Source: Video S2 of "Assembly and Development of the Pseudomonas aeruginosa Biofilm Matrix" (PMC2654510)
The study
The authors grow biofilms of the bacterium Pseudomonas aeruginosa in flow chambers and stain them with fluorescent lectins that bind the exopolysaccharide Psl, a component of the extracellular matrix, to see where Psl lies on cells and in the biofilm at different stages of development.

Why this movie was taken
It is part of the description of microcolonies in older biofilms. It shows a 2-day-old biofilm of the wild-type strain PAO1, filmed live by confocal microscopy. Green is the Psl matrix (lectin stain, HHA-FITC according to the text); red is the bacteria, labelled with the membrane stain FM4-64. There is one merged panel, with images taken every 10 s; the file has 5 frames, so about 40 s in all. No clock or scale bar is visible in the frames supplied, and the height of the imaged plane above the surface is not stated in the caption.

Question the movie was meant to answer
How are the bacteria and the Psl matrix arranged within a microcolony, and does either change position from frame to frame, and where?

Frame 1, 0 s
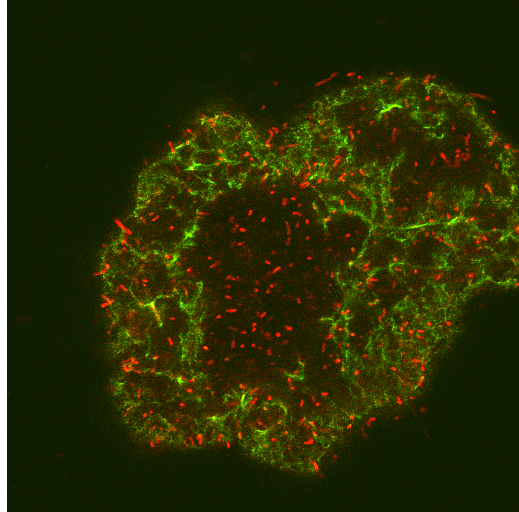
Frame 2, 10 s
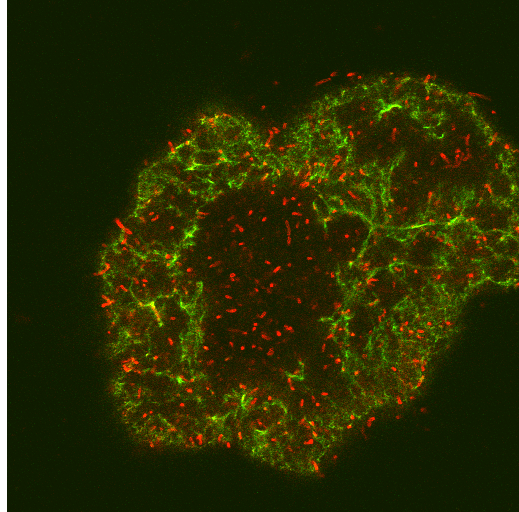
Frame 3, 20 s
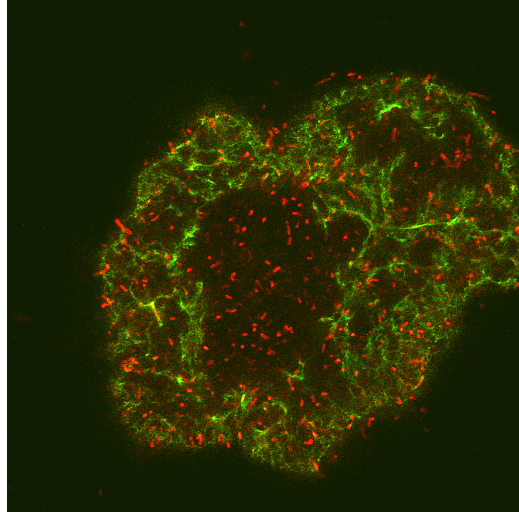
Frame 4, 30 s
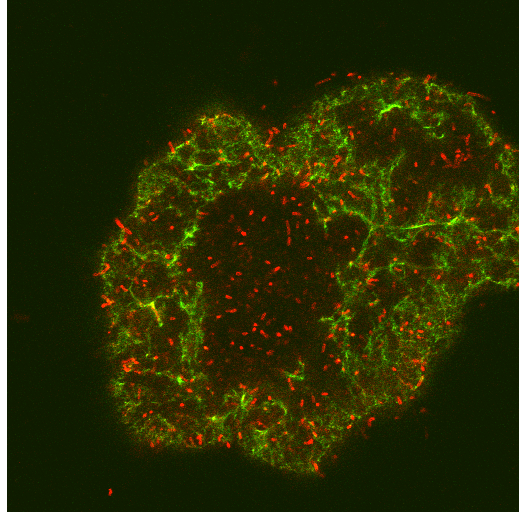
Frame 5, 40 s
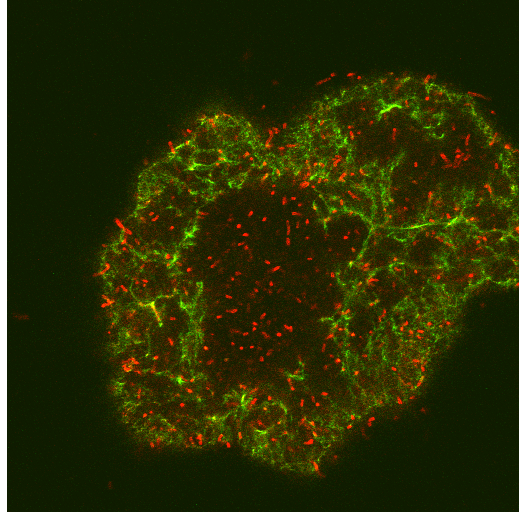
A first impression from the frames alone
Core bacteria are confined without visible Psl, as if held in an unseen gel. Frames: most core profiles can be matched one-to-one over 40 s. Typical shifts are about a tenth of a cell length and hardly larger at 40 s than at 10 s, although the cells sit apart from one another and almost no lectin signal surrounds them. Established: unrestrained micrometre-sized rods would diffuse micrometres in 10 s, and swimmers would go much further. Inference: an unlabelled elastic material (eDNA, Pel, or Psl the lectin cannot reach or recognise) holds cells after Psl is scarce. This could be a stage before the swimming-cell cavity, with Psl loss coming before loss of a second scaffold.

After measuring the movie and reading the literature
Bacteria called "swimming" mostly stay put
In the Psl-poor centre of one Pseudomonas microcolony, where the paper says bacteria swim, 34 of 48 stained bacteria ended within about half a micrometre of where they began 40 seconds earlier, which suggests, but does not prove, that something the lectin stain does not show is still holding them.

The cause of what follows is untested: this movie has no eDNA or Pel stain, no perturbation and no fast imaging.

What is seen is that most bacteria in the Psl-poor core stay put. Of 48 core profiles in the first frame, 41 could be linked through all five frames and 34 ended within 2 px of their start; in the wall it was 186 of 218. Median core shift was 0.59 px at 10 s and 0.81 px at 40 s, roughly 0.13 and 0.18 um (scale from Fig 5A). There is no drift and shifted positions match only 4-11%.

The core is not rigid. Its cells wander more than wall cells (0.47 against 0.20 px, p=9e-7), and more the deeper they lie (rho 0.51, 41 tracks), also after controlling for brightness. That trend was found after looking. Several measurements argue against tight holding: the brightest spots fell from 78% to 53% within 2 px between 10 and 40 s, and core image correlation fell from 0.86 to 0.76 while the wall's did not. Mean squared displacement levels off, but my 6 px linking limit and seven lost tracks favour that result. Elastic caging is therefore not established; slow creep remains possible.

The method can detect mobility: in Video S3, 40-52% of cavity spots matched at 10 s, against 85-86% in this core. S3's wall fell to 63-78% at 40 s, so the contrast is clearest at 10 s, and strain and stain differ.

The paper presents Video S2 as swimming bacteria, and Fig 5A, by eye the same colony, places its swimming arrow on this core. In the filmed plane the resolved majority do not swim. A fast or dim minority, or swimmers at another height or time, are not excluded; dim core pixels vary up to 20% more than the wall's.

Lectin signal near core cells is barely above outside (31.6 against 28.0; wall 50.4). The paper puts eDNA and dead cells in this zone, making an eDNA-containing polymer plausible. But bright profiles are equally sparse in core and wall, so unseen neighbours may cage them. Undetected Psl and out-of-plane attachment also remain.

The nearest known result is the source paper's own cavity before swimming (Fig 5C). What is left as new is that its swimming example mostly stays put. Two relevant papers could not be opened. Decisive tests: fast tracking with a dense cell label, eDNA and Pel stains, DNase.

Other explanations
1. Crowding by dim or unstained cells, about 30% as main cause. For: bright profiles are equally sparse in core and wall (about 1.7e-3 per px), so not all cells need be visible; dim red texture persists (r 0.72 to 0.61). Against: no direct image of such cells.
2. Very viscous fluid rather than elastic hold, about 15%. For: shifts grow 1.4-1.6 fold and matches decline. Against: MSD ratio upper bound 2.33, but gate-biased.
3. Psl not reached or below display, about 12%. For: green slightly above outside. Against: stained strands project into the core edge, so lectin enters at least there.
4. Attachment to Psl or substratum just out of plane, about 8%. Fig 5A calls similar panels 'middle' of a 28 um colony; the movie's height is not stated.
5. Dead or inactive cells in an otherwise open cavity: would not swim but should still diffuse or sink, so this alone does not explain holding. FM4-64 does not report viability.
6. Fast or dim swimmers also present: not excluded as a minority (excess variance); does not explain the cells that stay.
7. Repeated frames: rejected.

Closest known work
Nearest: PMC2654510 (opened, source): a Psl-poor cavity before swimming cells appear, with eDNA there. New here: the cells in its own 'swimming' movie mostly stay put, with position measurements. 
PMC9112934 (opened passages): cells suspended apart in calcium-alginate gel without Psl or Pel; mucoid strain, no tracking in passages read. 
PMC10746223 (opened passages): native dispersion, central voids, higher pelA, pslG, endA and eddA expression; no cell motion in passages read. 
PMC3572637 (opened passages): eDNA in the stalk. PMC6522473 (opened passages): Psl at periphery, Pel interacts with eDNA. PMC12034520 (opened passages): cites Psl-eDNA skeleton. PMC9135694, PMC9021892 (opened passages): cite Pel cross-linking eDNA. 
PMC3029257 (abstract in search only): Pel holds PA14 cells together. 
PMC4568648 and PMC4656019: tried, not in the open collection.

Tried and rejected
Drift or duplicate frames. Chance matching (null 4-11%). Single-row streaks as swimmers: the first count looked core-specific, but crops show multi-row blobs from jiggling or newly in-focus cells, and horizontal and vertical counts are alike; this does not exclude swimmers. Coherent core deformation: 10 s neighbour correlation -0.06 to -0.01; 40 s 0.25, on 19 pairs only. Brightness as the cause of the depth trend.

